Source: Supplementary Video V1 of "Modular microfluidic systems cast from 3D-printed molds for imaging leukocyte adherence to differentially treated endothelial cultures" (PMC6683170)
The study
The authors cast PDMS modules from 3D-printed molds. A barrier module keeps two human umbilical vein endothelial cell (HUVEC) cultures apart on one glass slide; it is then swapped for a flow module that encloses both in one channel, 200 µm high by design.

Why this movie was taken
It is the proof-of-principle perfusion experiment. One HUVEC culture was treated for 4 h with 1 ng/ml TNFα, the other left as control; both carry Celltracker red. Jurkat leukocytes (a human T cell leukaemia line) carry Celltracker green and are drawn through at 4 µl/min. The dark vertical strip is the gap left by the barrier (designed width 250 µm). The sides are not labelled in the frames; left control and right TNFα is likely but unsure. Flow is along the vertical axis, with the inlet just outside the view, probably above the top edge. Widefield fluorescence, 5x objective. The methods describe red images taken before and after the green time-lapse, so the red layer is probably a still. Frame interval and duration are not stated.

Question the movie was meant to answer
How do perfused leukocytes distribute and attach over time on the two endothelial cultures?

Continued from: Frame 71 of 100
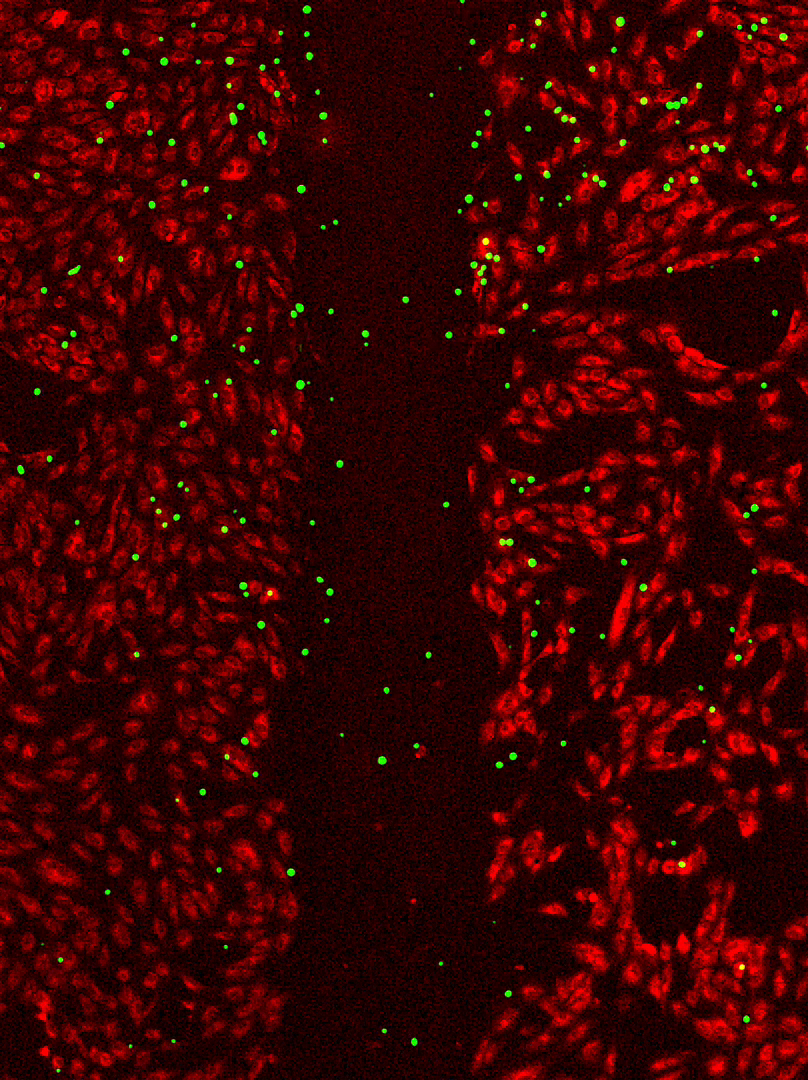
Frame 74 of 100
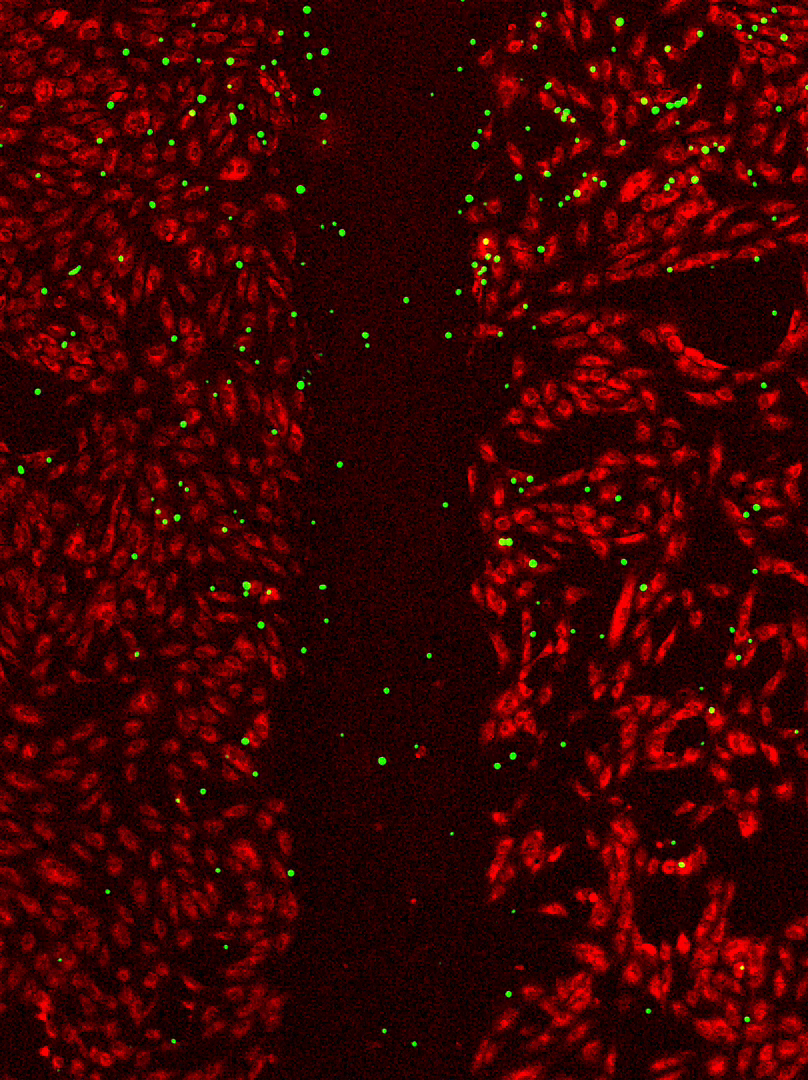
Capture still outpaces visible loss on both endothelial cultures, while attachment at the left culture's strip-facing margin remains mixed. The body that had slipped along it, probably the doublet, now stays fixed throughout, so slipping has ended in arrest. Farther along, the large newcomer lodged against a retained Jurkat is gone in the first step, and a similar body lies about eight cell diameters farther from the presumed inlet, against a larger held Jurkat. In the next step two smaller bodies lie side by side there, and by the end both are gone; the retained cell never moves. If these are the same cells, shear probably moved a loosely held clump, pulled it apart and carried it off, so contact with a bound Jurkat slowed it without securing it. Chance passage of separate cells remains possible.

On bare glass, one newcomer joins a held pair and stays, but another cell farther along is lost. New Jurkats appear in the upper left culture and at scattered sites on the right, where the tight inner-edge group stays largely intact. Neither culture visibly loses an established cell. These gains on both sides do not isolate a TNFα effect.

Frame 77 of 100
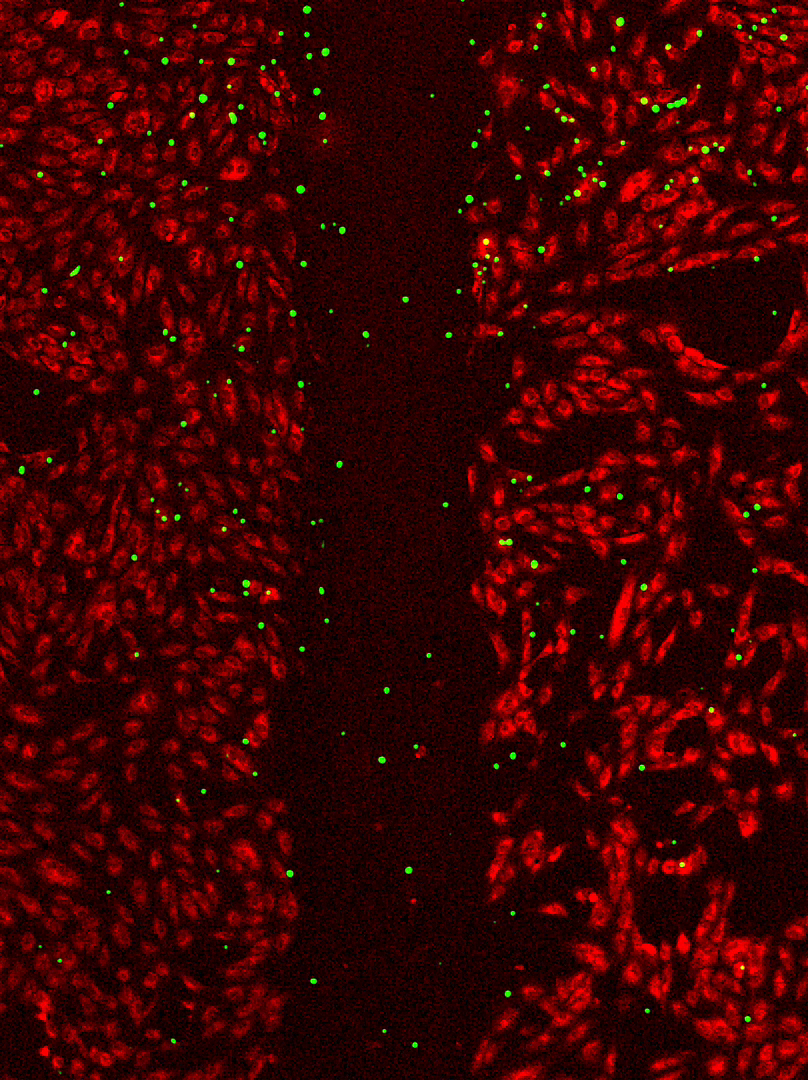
Jurkat capture advances slowly while free cells pass close to the strip's left margin. Midway through the interval, two faint objects there are drawn out along the flow axis, one beside a retained Jurkat, and neither is present one step later. Such streaks probably come from cells moving during the exposure. This is the clearest sign so far that some short-lived objects were never attached, so I should be more cautious about calling every earlier disappearance here weak or reversible adhesion.

Bare glass still collects cells: two round Jurkats appear in its lower half and stay put for the following step, too briefly to show firm arrest. In the left culture, a newcomer lies against a held cell. In the upper right culture, at least one joins a small existing group, and the tight inner-edge group persists. Bound neighbours, local adhesion molecules or altered flow could favour such sites. Gains on all three surfaces still do not isolate a TNFα effect.

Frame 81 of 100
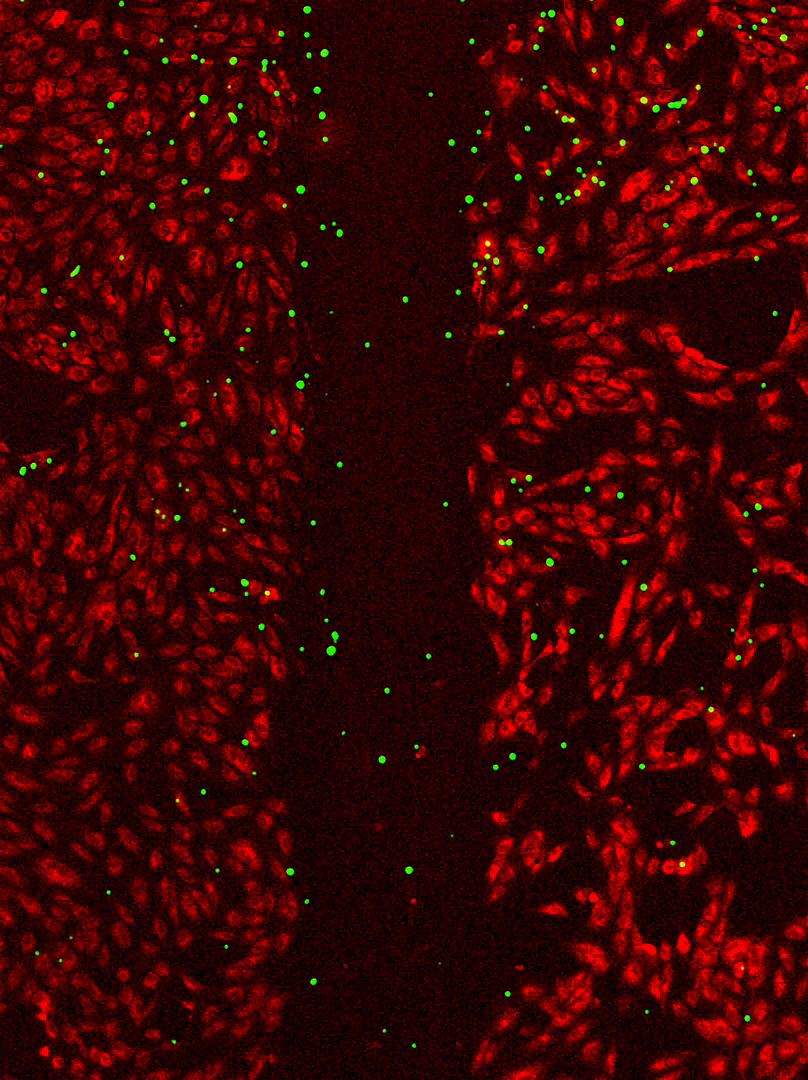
Jurkat attachment now shows both shear-sensitive loss and sideways movement over endothelium. On bare glass, the larger member of a previously held pair vanishes while its smaller neighbour stays; more drag on the larger body, or fewer bonds, could explain this. Along the strip's left margin, a cell beside a retained Jurkat is gone a step later. Farther from the presumed inlet, a large body, probably a small clump, stops and another lodges just upstream of it, consistent with collision-assisted capture that may not last.

In the right culture, one long-held Jurkat shifts about two cell diameters across the flow axis in diminishing steps. Steady drag along the channel would not push it sideways, so active crawling on integrin ligands such as ICAM-1 is possible. A small labelled body appears ahead of it after the first step and then merges with its outline, so contact with a newcomer could also have drawn or masked it; local cross-flow or slipping around endothelial cells are further possibilities.

Most other cells stay held. In the left culture's hole a newcomer settles between two retained cells, again showing capture without evident endothelial contact. Gains remain small and mixed, leaving TNFα specificity unresolved.

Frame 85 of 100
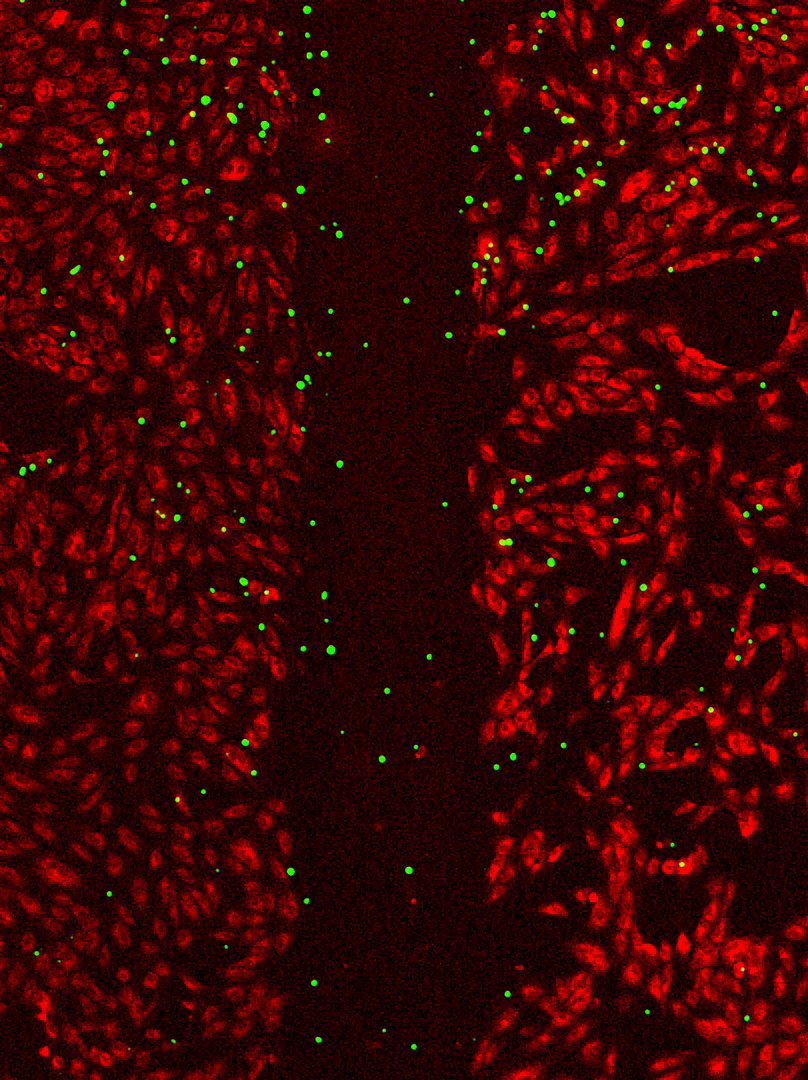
Jurkat cells keep colliding with neighbours already held, but contact alone does not decide whether they stay. Along the strip's left margin, the cell lodged just upstream of the probable clump is gone within one step, as suspected, while the clump itself holds throughout. That weakens my suggestion that larger bodies detach because of drag; the number and strength of bonds probably matter more. In the upper left culture, by contrast, a large newcomer stops against a retained Jurkat and remains for the next two steps. Endothelial ligands beneath it may add anchorage, but two cases cannot show this.

Bare glass still collects cells: one near the downstream end stays for a step, and a close pair forms beside the left culture. Another strip cell appears only once and was probably passing.

Scattered newcomers join both cultures. Beside a large retained Jurkat at the right culture's inner edge, small neighbours shift or are replaced, while the tight group nearby largely holds. Neither culture gains a clear new advantage, so TNFα specificity remains unproven.

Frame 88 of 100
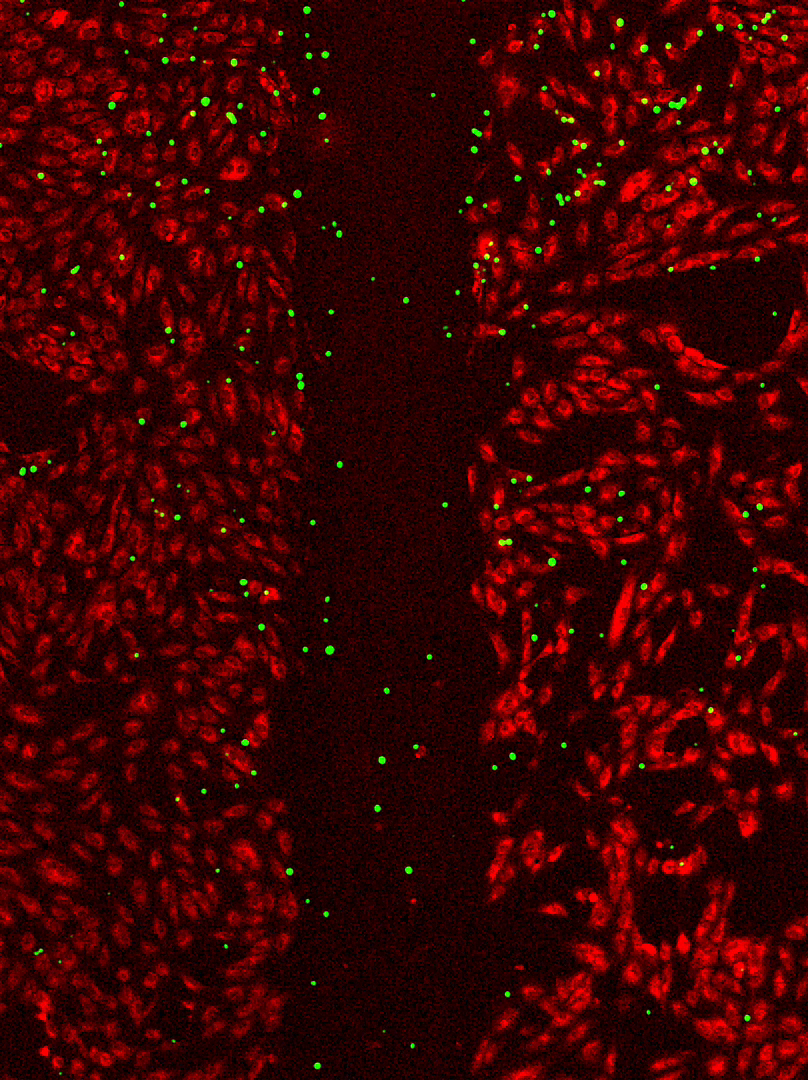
Jurkat cells still come and go around firmly held neighbours, on endothelium as well as bare strip; the left culture gains a few, the right hardly changes and the strip loses slightly. In the upper left culture, the large newcomer that had stopped against a retained cell stays for two more steps, then is gone while the original remains. That corrects my earlier suggestion that endothelial ligands might secure it: they only delayed it. A small body on the retained cell's downstream side merely brightens and fades in place.

A different large body, held at the strip's left margin nearer the presumed inlet than the recent clump, loses its small neighbours, then another cell lodges on its presumed upstream side. A large body likewise stops upstream of a retained cell near the right culture, but only a small, dim object remains there next. Held cells probably obstruct passing ones without bonding them firmly.

On the strip, one Jurkat arrests for a step, while another near the downstream end, fixed at first, seems to slip about three diameters along the flow in the last step, unless replaced. The right culture gains a pair near its upper inner edge and cells in its upper outer corner, too few to demonstrate TNFα-specific capture.

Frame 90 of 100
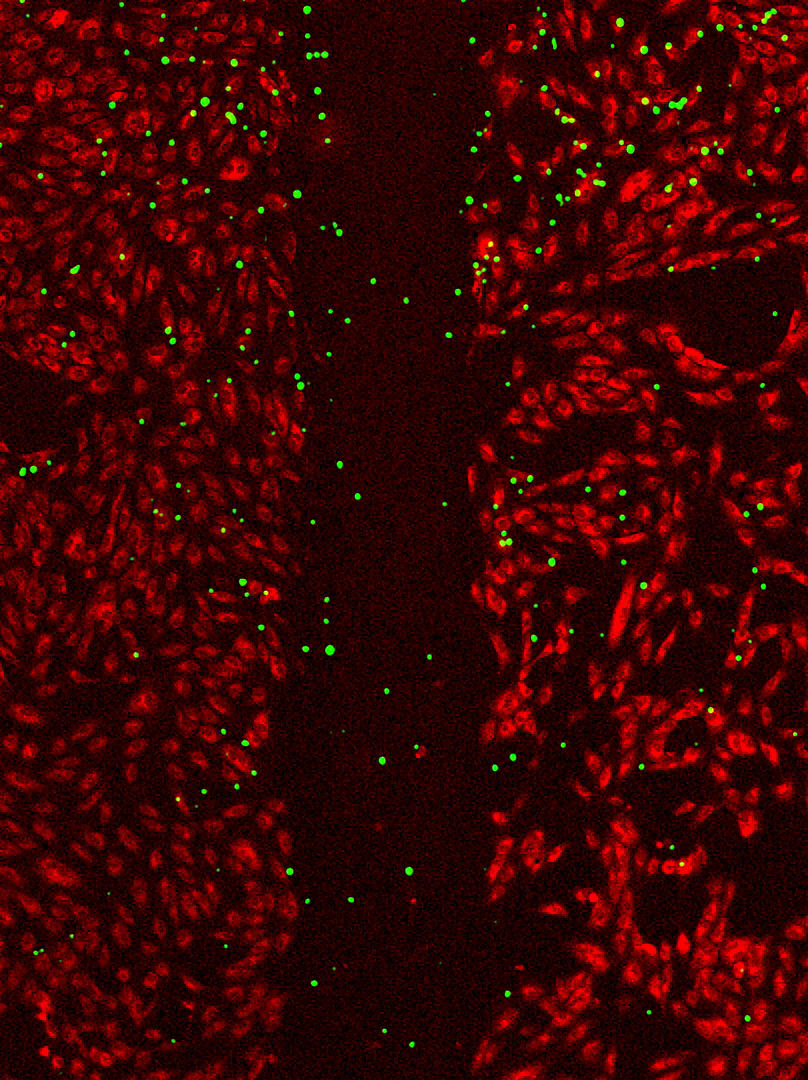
Jurkat capture outpaces visible loss again on all three surfaces, although single bare-strip contacts remain brief. At least three strip cells disappear, two near the downstream end and one that was still held a step earlier, and the smaller member of a pair beside the right culture goes too. Yet the strip gains more than it loses, since newcomers arrive early and several stay for the next step, and a third group appears at the end. Such exchange fits weak, non-specific bonds under shear, with arrivals for now in excess.

The large body held at the strip's left margin stays fixed with the cell lodged just upstream of it, while its smaller neighbours change again. On the right culture, the tight inner-edge group gains about one cell, a pair farther downstream gains a third, and a large cell stops among Jurkats in the upper part. The upper left culture gains several too, so the TNFα effect remains unresolved.

One strip cell grows brighter and larger without moving, while some culture cells dim in place, so small apparent gains or losses may partly reflect focus or display changes.

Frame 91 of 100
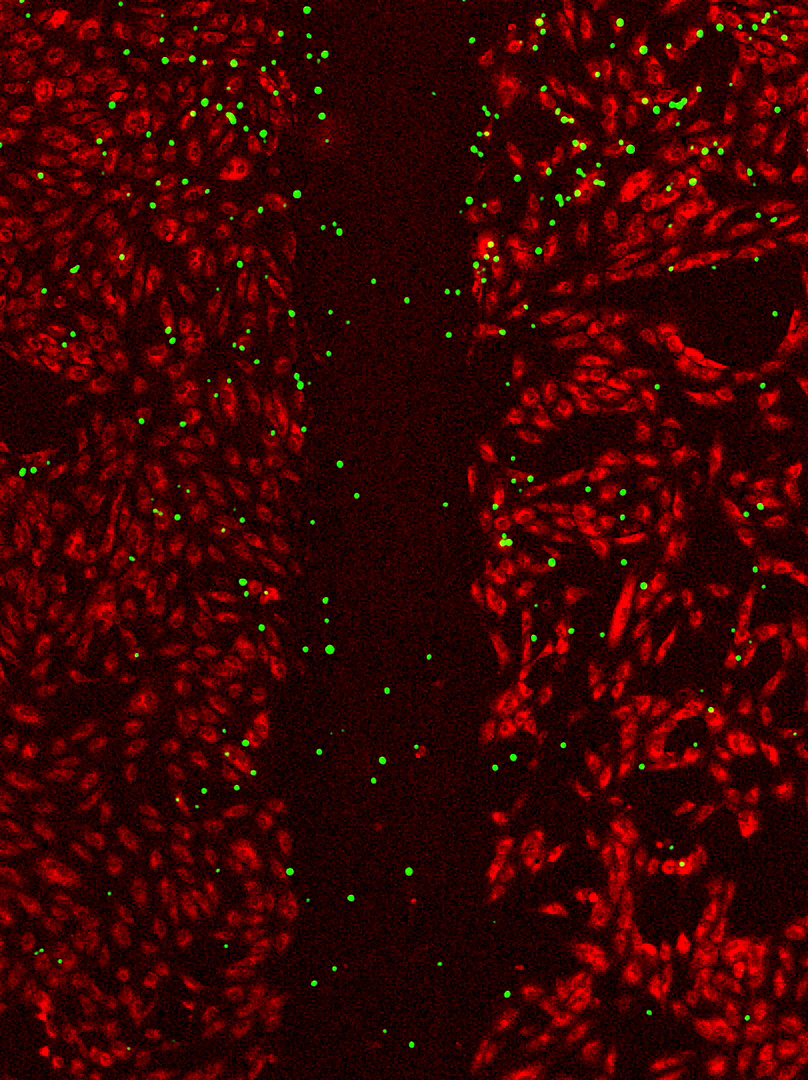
Jurkat arrivals briefly outpace visible loss in this single step, and many stop beside cells already held. At the right culture's upper inner edge, about three newcomers appear close to retained Jurkats, leaving a loose group of about seven. Disturbed flow around bound cells, Jurkat-to-Jurkat contact or locally dense adhesion molecules could each slow them there. Earlier neighbours of this kind often left, so firm capture is not yet shown. The tight group farther along that edge stays largely in place.

Bare glass also gains at least four cells, one next to a held Jurkat by the right culture and another beside a retained cell in the lower half. Almost all its earlier cells persist, so the strip's renewed gain continues, probably with fluctuating delivery. Pairing on the strip shows that TNFα-induced ligands are not needed for it.

The left culture changes little: a few cells appear or brighten while others dim in place.

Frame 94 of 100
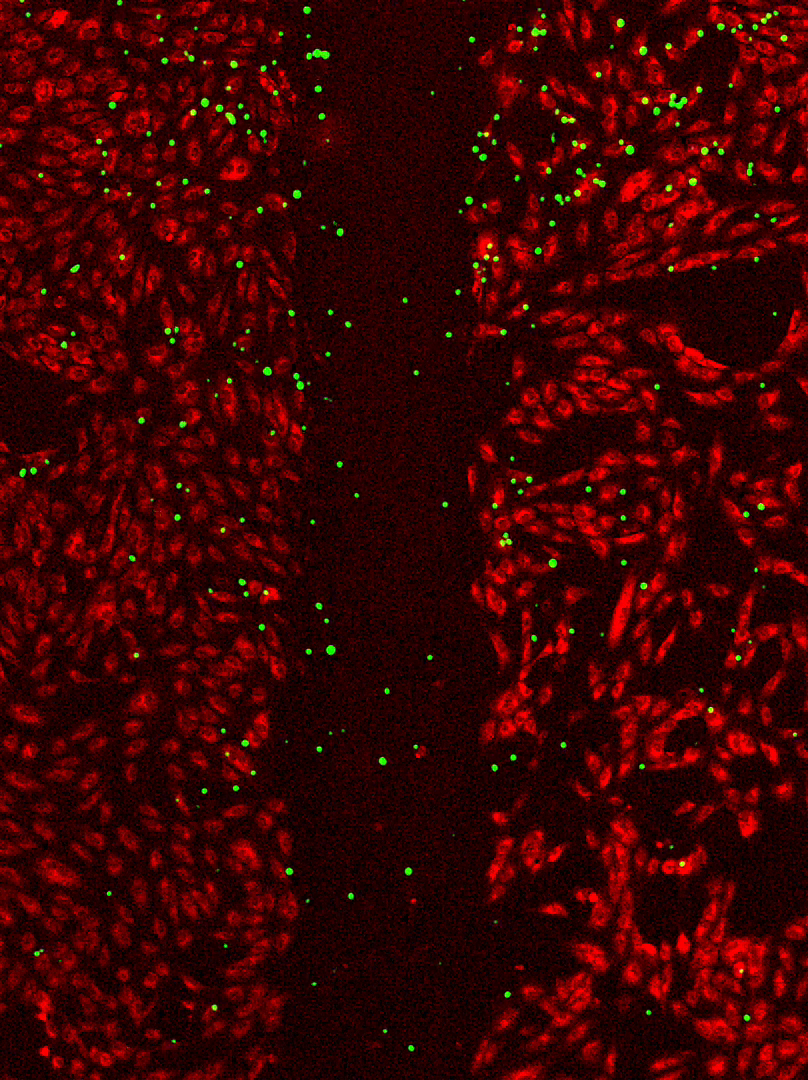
Jurkat capture slows to near balance on the bare strip, because most recent pairings there prove brief, while the right culture still gains cells. The newcomer beside a held cell next to the right culture is lost within one step, and the one paired in the strip's lower half has gone by the end, while their partners stay. The burst I described therefore added mostly short-lived contacts on the strip, probably too weakly bonded to resist shear. Another strip cell vanishes as one appears farther along, which could be relocation or chance exchange. Faint, drawn-out objects near the left margin fit cells still passing in suspension.

On the right culture, the loose group at the upper inner edge thins to about five, leaving a firmer core, and the tight group farther along persists. A Jurkat stops over endothelium lower down and stays for a step. The left culture gains a large body near the one long held at the strip's margin, plus a cell near its downstream end that holds for two steps. Likely control endothelium thus still captures cells. No established cell visibly leaves either culture, so TNFα specificity remains unresolved.

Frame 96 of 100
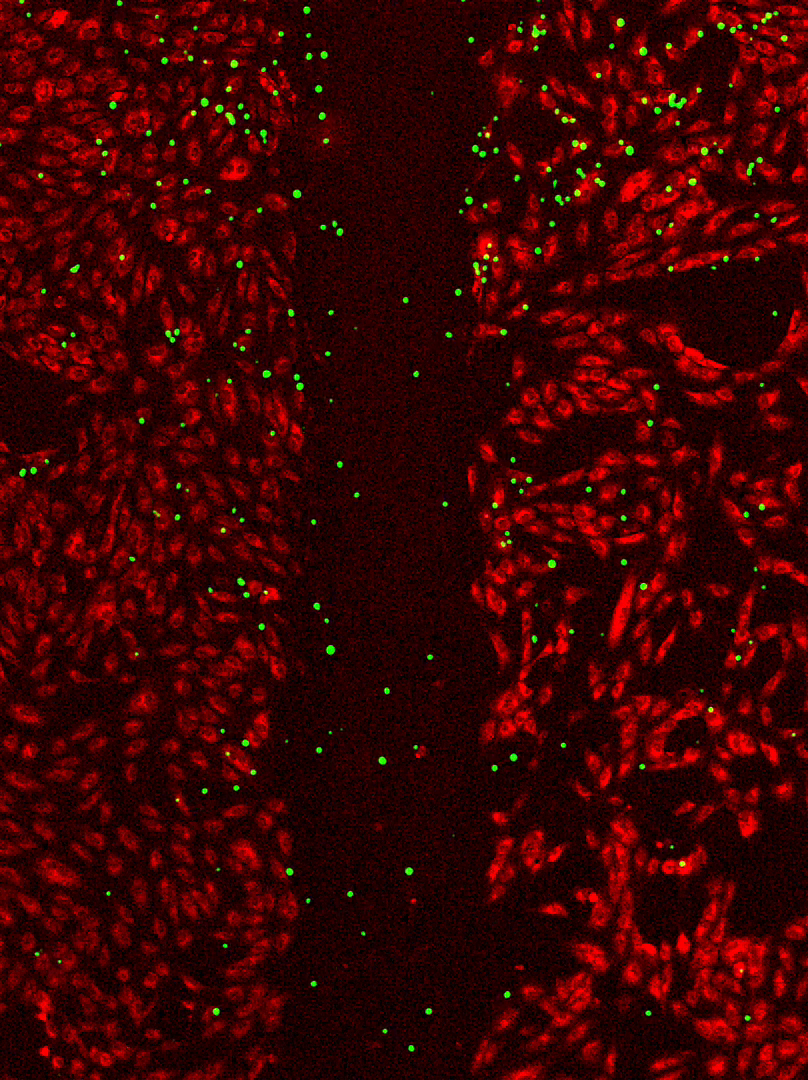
Jurkat turnover now leaves the bare strip slightly emptier, while both cultures hold nearly all their cells. Near the upper left margin, the trio on the strip, built when a newcomer joined a held pair by frame 74, keeps its places. One member goes from faint and drawn out to round at the same spot, and a dim neighbour brightens. Since these cells were held before, this is probably a focus or display change rather than new capture.

Elsewhere the strip loses cells: the close row near the top thins as a recent arrival goes, and the small companion of the large clump farther down, itself long held, disappears in the last step. A smaller, more lasting Jurkat can thus leave before its larger neighbour. Two newcomers lie near the downstream end, too recent to call arrested.

The right culture's tight inner-edge group gains about one cell, while a smaller cluster farther downstream seems to lose one. Scattered cells also appear on the left. Most bound cells hold on both cultures, so short-term retention still does not isolate a TNFα effect.

